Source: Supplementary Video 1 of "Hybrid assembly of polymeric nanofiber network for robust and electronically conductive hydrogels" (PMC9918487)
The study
The authors make conductive nanofiber hydrogels (CNH) from aramid nanofibers, polyvinyl alcohol and the conducting polymer polypyrrole, measure their electrical and mechanical properties, and test them as skin electrodes and as substrates for heart muscle cells.

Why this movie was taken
It is part of the cell culture tests. Cardiomyocytes from the ventricles of 2-day-old Sprague-Dawley rats were seeded on gelatin-treated CNH or on rigid, non-conductive tissue culture plate (TCP) as control. Five days after seeding they were loaded with the calcium indicator Fluo-4 AM (green, brighter when intracellular calcium rises) and filmed on an inverted fluorescence microscope. The supplement lists TCP and then CNH. The first and last frames are different fields with scale bars of different length (each 100 µm), so the two conditions probably follow one another in that order, but no substrate label is visible in these two frames. Frame interval and total duration are not stated, and no clock is visible in them.

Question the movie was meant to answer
How does calcium change over time in cardiomyocytes on each substrate, and how do the changes in different cells of a field relate to each other?

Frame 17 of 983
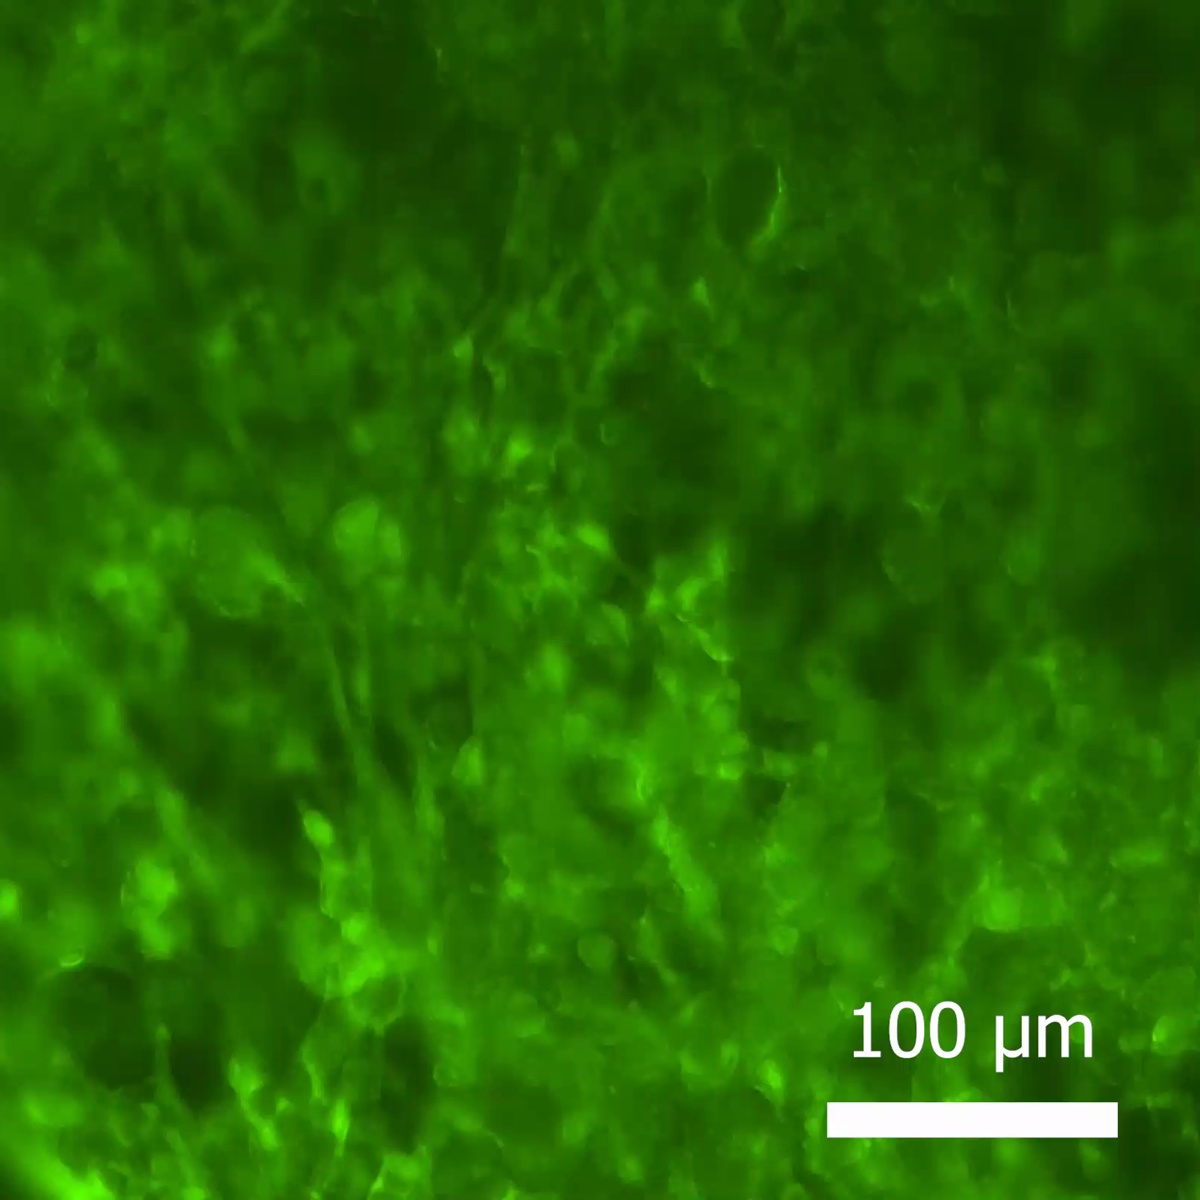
Ventricular cardiomyocytes from newborn rats have formed a crowded, uneven culture five days after seeding, on the rigid control plate, as the caption "Cells on TCPs" just before them states. In such cells, an action potential opens L-type calcium channels, and the entering calcium triggers further release from the sarcoplasmic reticulum through ryanodine receptors. Calcium binding to troponin then drives contraction, and SERCA and the sodium-calcium exchanger clear it so the cell relaxes. Newborn myocytes have few T-tubules and an immature reticulum, so they depend more than adult cells on entry across the surface membrane. Gap junctions can carry excitation between neighbours, so a well-coupled sheet should flash almost together, while poorly coupled cells should keep separate rhythms. The movie tests which happens on each substrate.

Here the cells hold Fluo-4 at uneven levels: rounded cells and clumps are brighter than the dim areas between them, and thin, elongated cells or processes run among them. Much of the layer lies out of focus, suggesting cells piled at several depths. One frame cannot separate rest from a calcium transient. The bright cells may have high calcium, but greater thickness, heavier dye loading or injury would look similar; only changes over time can show beating and coupling.

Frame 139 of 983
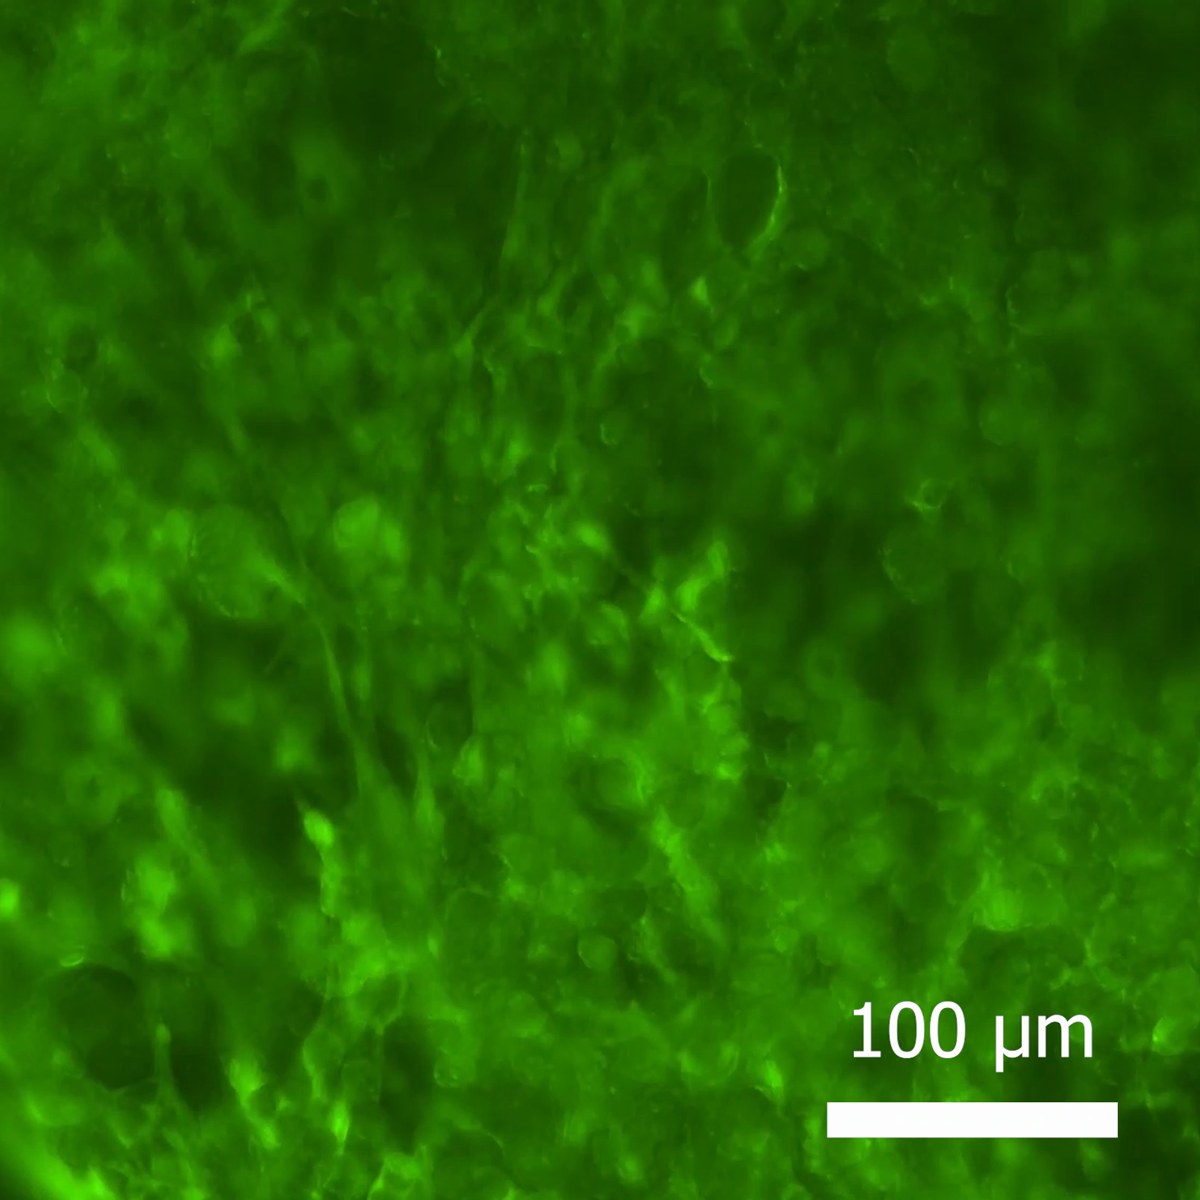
The plate-grown myocytes are active, but as separate cells: many small spots of Fluo-4 rise and fall repeatedly, each on its own schedule, while the field as a whole never flashes. An elongated bright cell beside the crowded cluster brightens about every 12 frames, a small cell strand at the cluster's other edge about every 10, a rounded cell at the field's margin about every 18, and other cells every 25 to 50. Each swing is modest, roughly 15 to 30% of the cell's own signal, and riding on a high, steady background that probably comes from out-of-focus cells, so it is easily missed in still frames.

Two touching rounded cells show the point best: one brightens while the other dims, and their signals are uncorrelated. Cell-sized changes that repeat at different periods cannot come from focus drift or bleaching, which explain only the 3% overall fade. Spontaneous action potentials in poorly coupled myocytes fit well; reticulum-driven calcium oscillations without a full action potential would look alike. Isolated cardiomyocytes are known to beat at widely scattered intervals until they join a cluster (PMC8178324). Gap-junction coupling here therefore seems too weak, or too local, to impose one rhythm. Some of the slowest signals may come from non-myocytes.

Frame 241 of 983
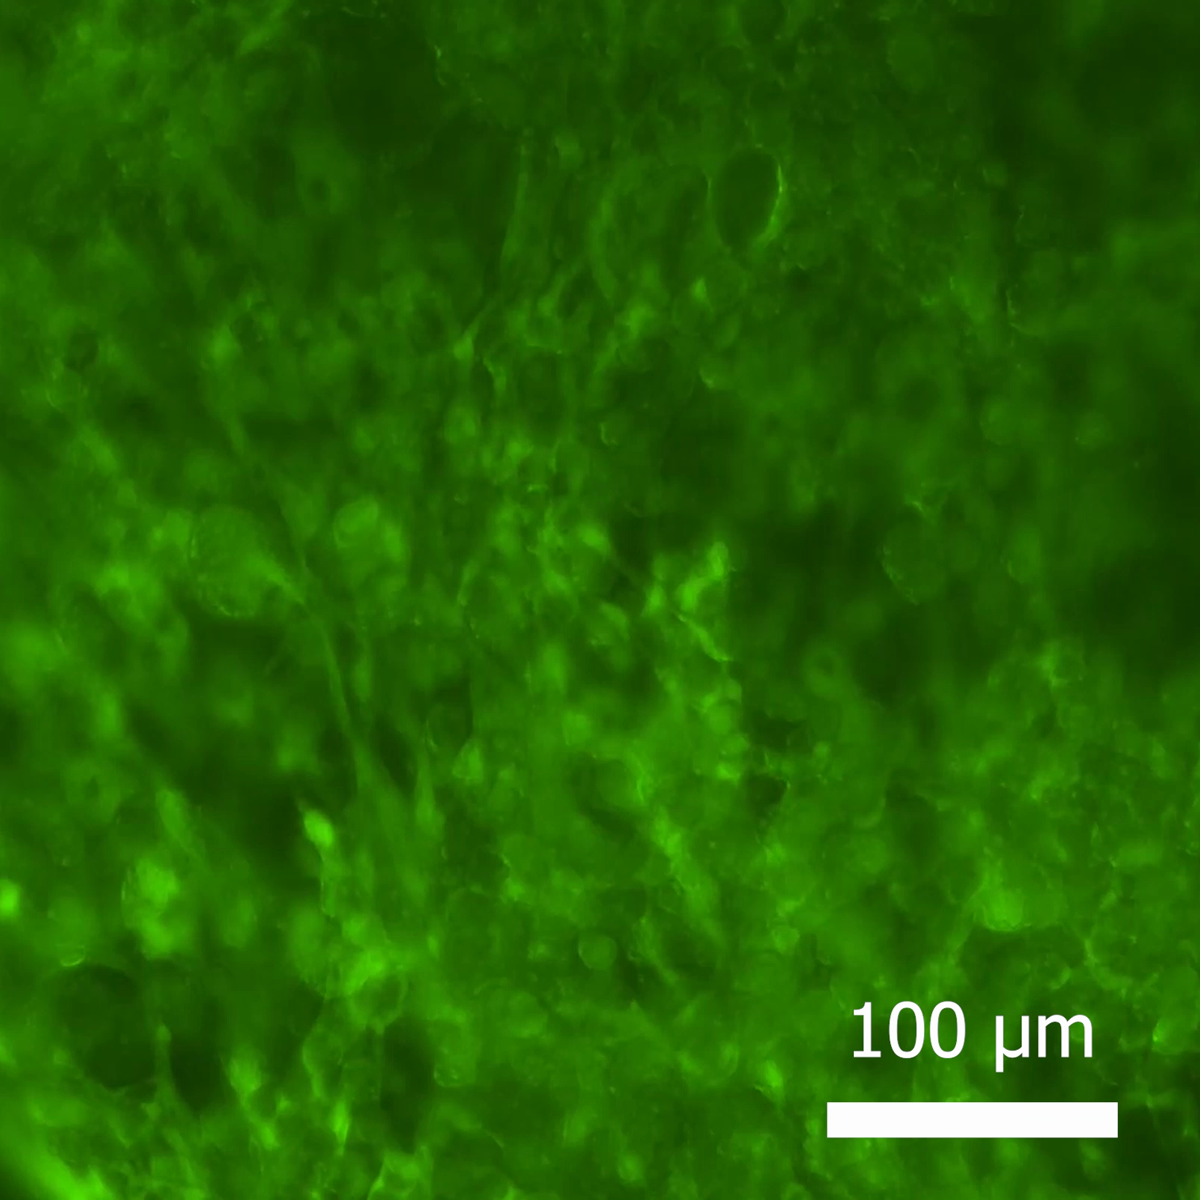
The plate-grown myocytes go on cycling calcium independently, with no transient shared across the field. The elongated bright cell keeps its beat of about 12 to 14 frames, the strand at the cluster's edge about 10, and the rounded cell at the margin slows slightly to about 21. The two touching rounded cells still take turns: one peaks near frames 149, 175 and 201, the other near 143, 167, 203 and 223, so contact alone does not lock them together. Such stable but different periods suggest that each cell, or a very small group, has its own pacemaker-like source and that little current passes between them.

The changes are confined to patches about the size of one cell: beyond roughly 20 µm the signals are unrelated, and at any moment some cells rise as others fall. That rules out a shared focus shift. The long processes beside the bright cells change little, with no clear shortening that could be followed.

The overall signal drops by only about 2%, probably bleaching. The steady brightness of the layer thus hides activity rather than showing quiet cells, because unsynchronised transients average out across the field.

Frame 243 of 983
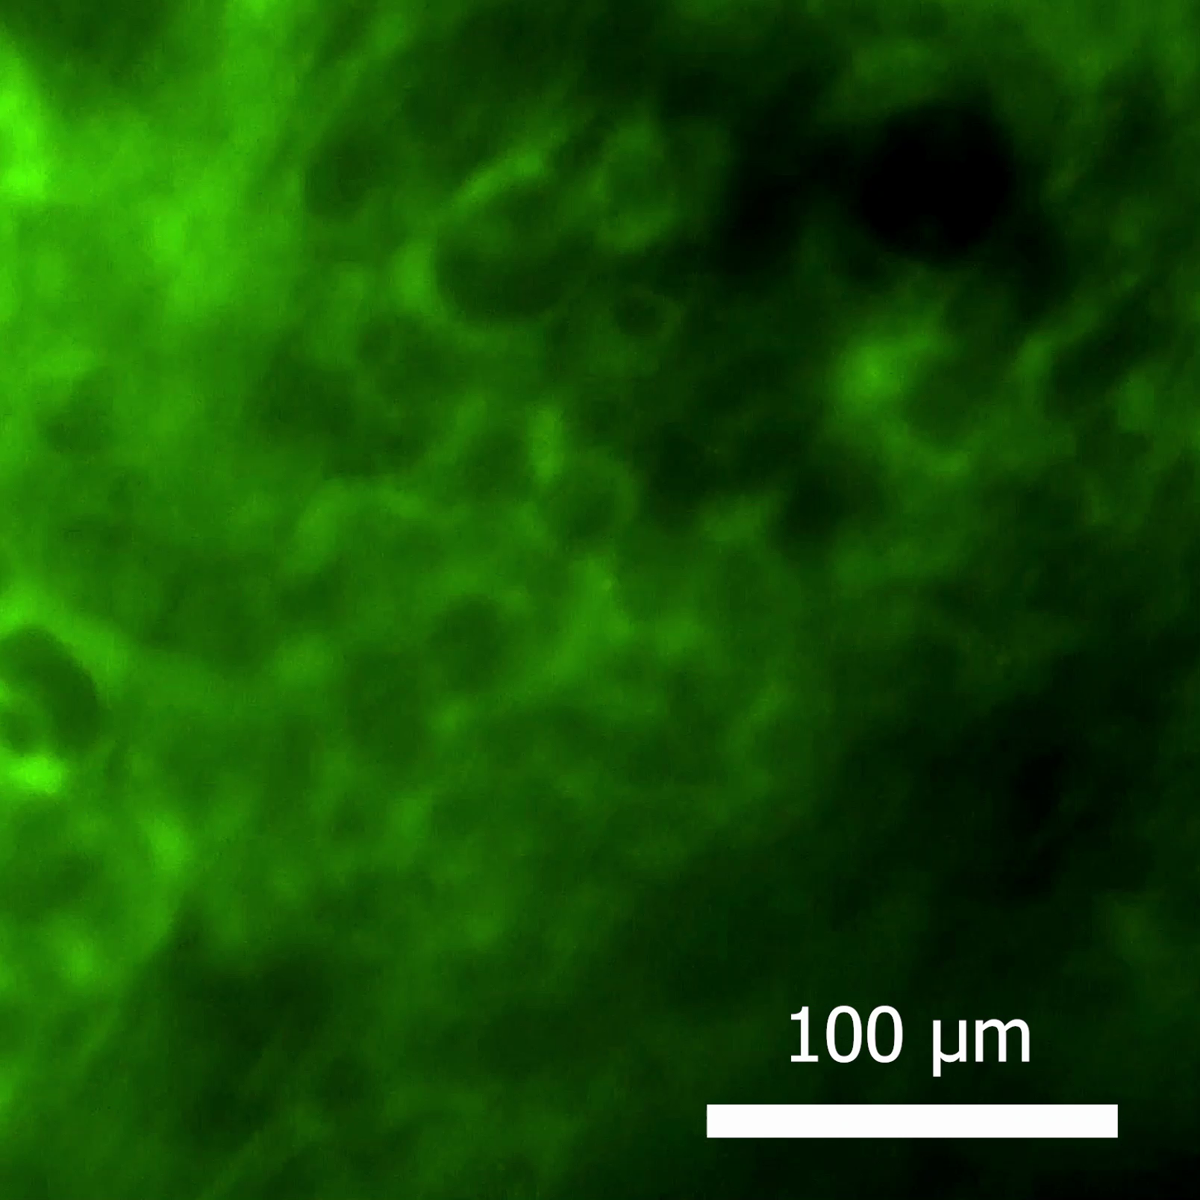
The movie has cut to a second culture field of myocytes, so the difference in brightness is not a calcium response of the earlier cells. No new caption intervenes, so these cells are most likely still on the control plate. The longer scale bar shows that they are seen at higher magnification. Fluo-4 signal forms a nearly continuous network around dim, rounded areas, some 13 to 20 µm wide and others above 30 µm. The larger ones are too big for typical nuclei and are probably gaps or poorly loaded cells.

One side of this culture is much brighter across many cells. They could be sharing a calcium rise, but thicker tissue, uneven dye loading or illumination would look the same in one frame. The first field closed with its cells still flickering out of step. This more continuous-looking layer offers a second test: if its cells are better joined, patches should brighten and dim together, whereas weak coupling should again leave neighbours on separate schedules.

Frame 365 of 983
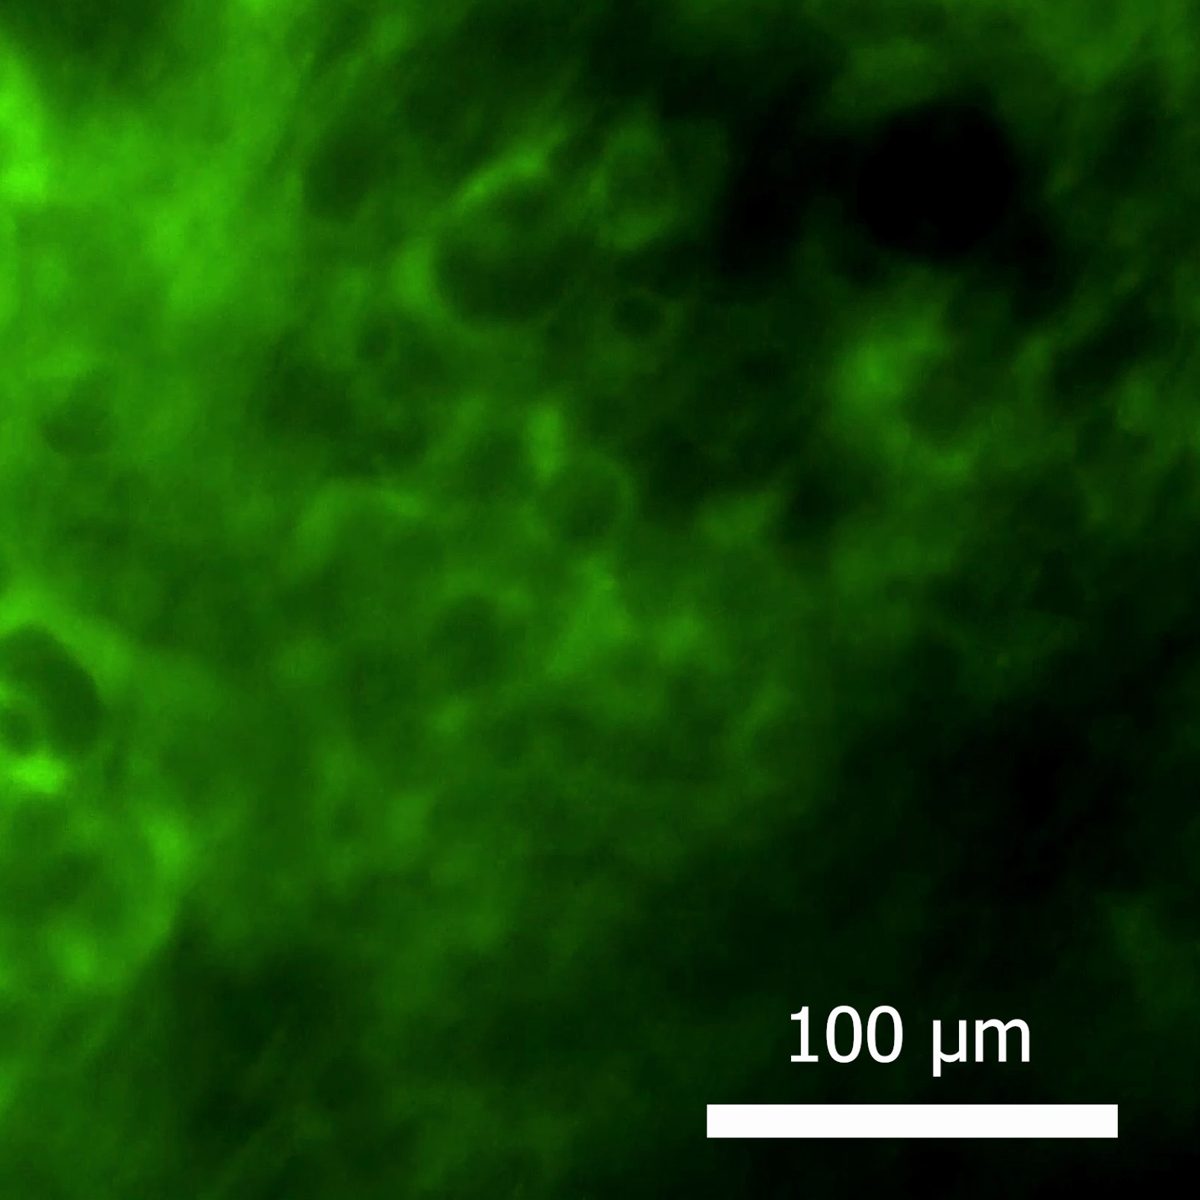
The myocytes in this second field, most likely on the plate, show local calcium activity but no shared beat. Soft patches of Fluo-4, one or a few cells wide, brighten and fade by roughly 10 to 25% at different times. A patch in the crowded network peaks about every 20 frames (near 259, 277, 295, 309, 331 and 353), a patch along the lower edge of the network more often, and a patch beside the bright side only near 305. While some patches rise, others fall, so focus or illumination changes across the field cannot explain them.

Neighbouring signals stay related over some 20 to 30 µm, farther than in the first field. Small coupled groups would do that, but so would blur from cells out of focus, which dominates here. Either way, excitation does not spread through the layer. The bright side barely flickers, so thick or heavily loaded tissue explains its brightness better than a shared calcium rise.

The whole layer also fades by about 11%, smoothly and without an onset, most likely through bleaching. The ring-shaped outlines keep their places, so no contraction can be followed.

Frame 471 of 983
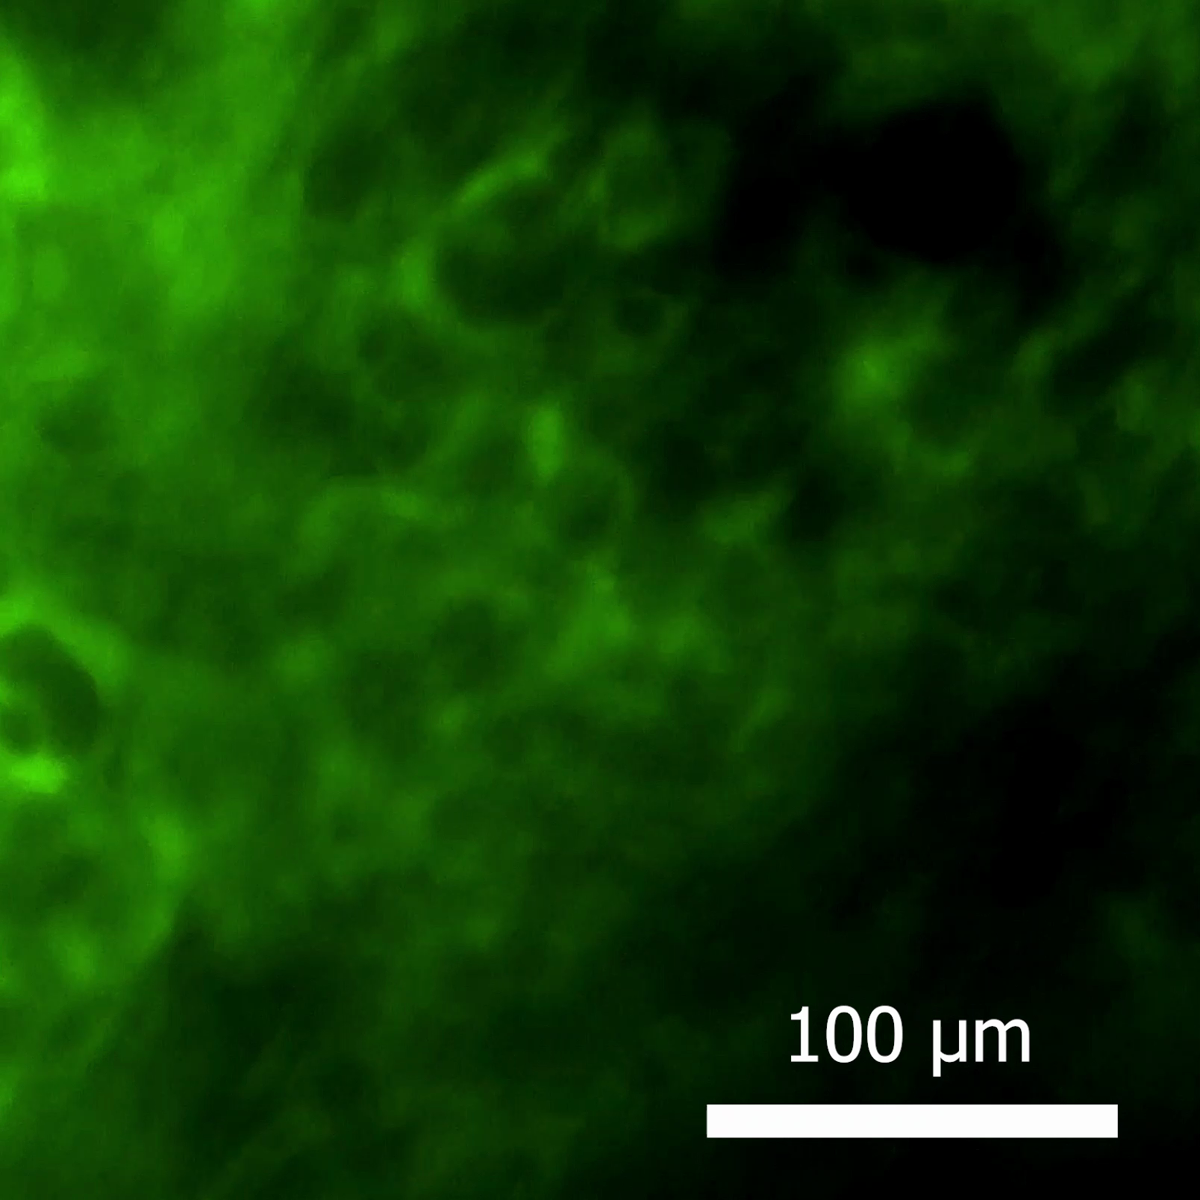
The myocytes in this second field keep cycling calcium in separate patches, and the activity stays unsynchronised to the end. The patch in the crowded network still brightens about every 20 frames (near 371, 391, 405, 427 and 449), while the patch beside the bright side peaks only near 373 and 433 and another in the network near 415. Around frame 433 one patch is rising as several neighbours fall, so no front of calcium crosses the layer.

The swings become smaller in many places than before. Dye bleaching would shrink them together with the further 10% fade, but cells entering a weaker rhythm, perhaps through light damage, could do the same. The bright side again fades without flickering.

Rings and gaps keep nearly their positions, and no repeated shortening can be followed; contraction may be weak, or hidden by blur. As in the first field, myocytes lie close together without sharing a beat. That suggests few working gap junctions, or excitation too weak to bring neighbours to threshold, though this movie reports calcium only and shows neither junctions nor voltage.

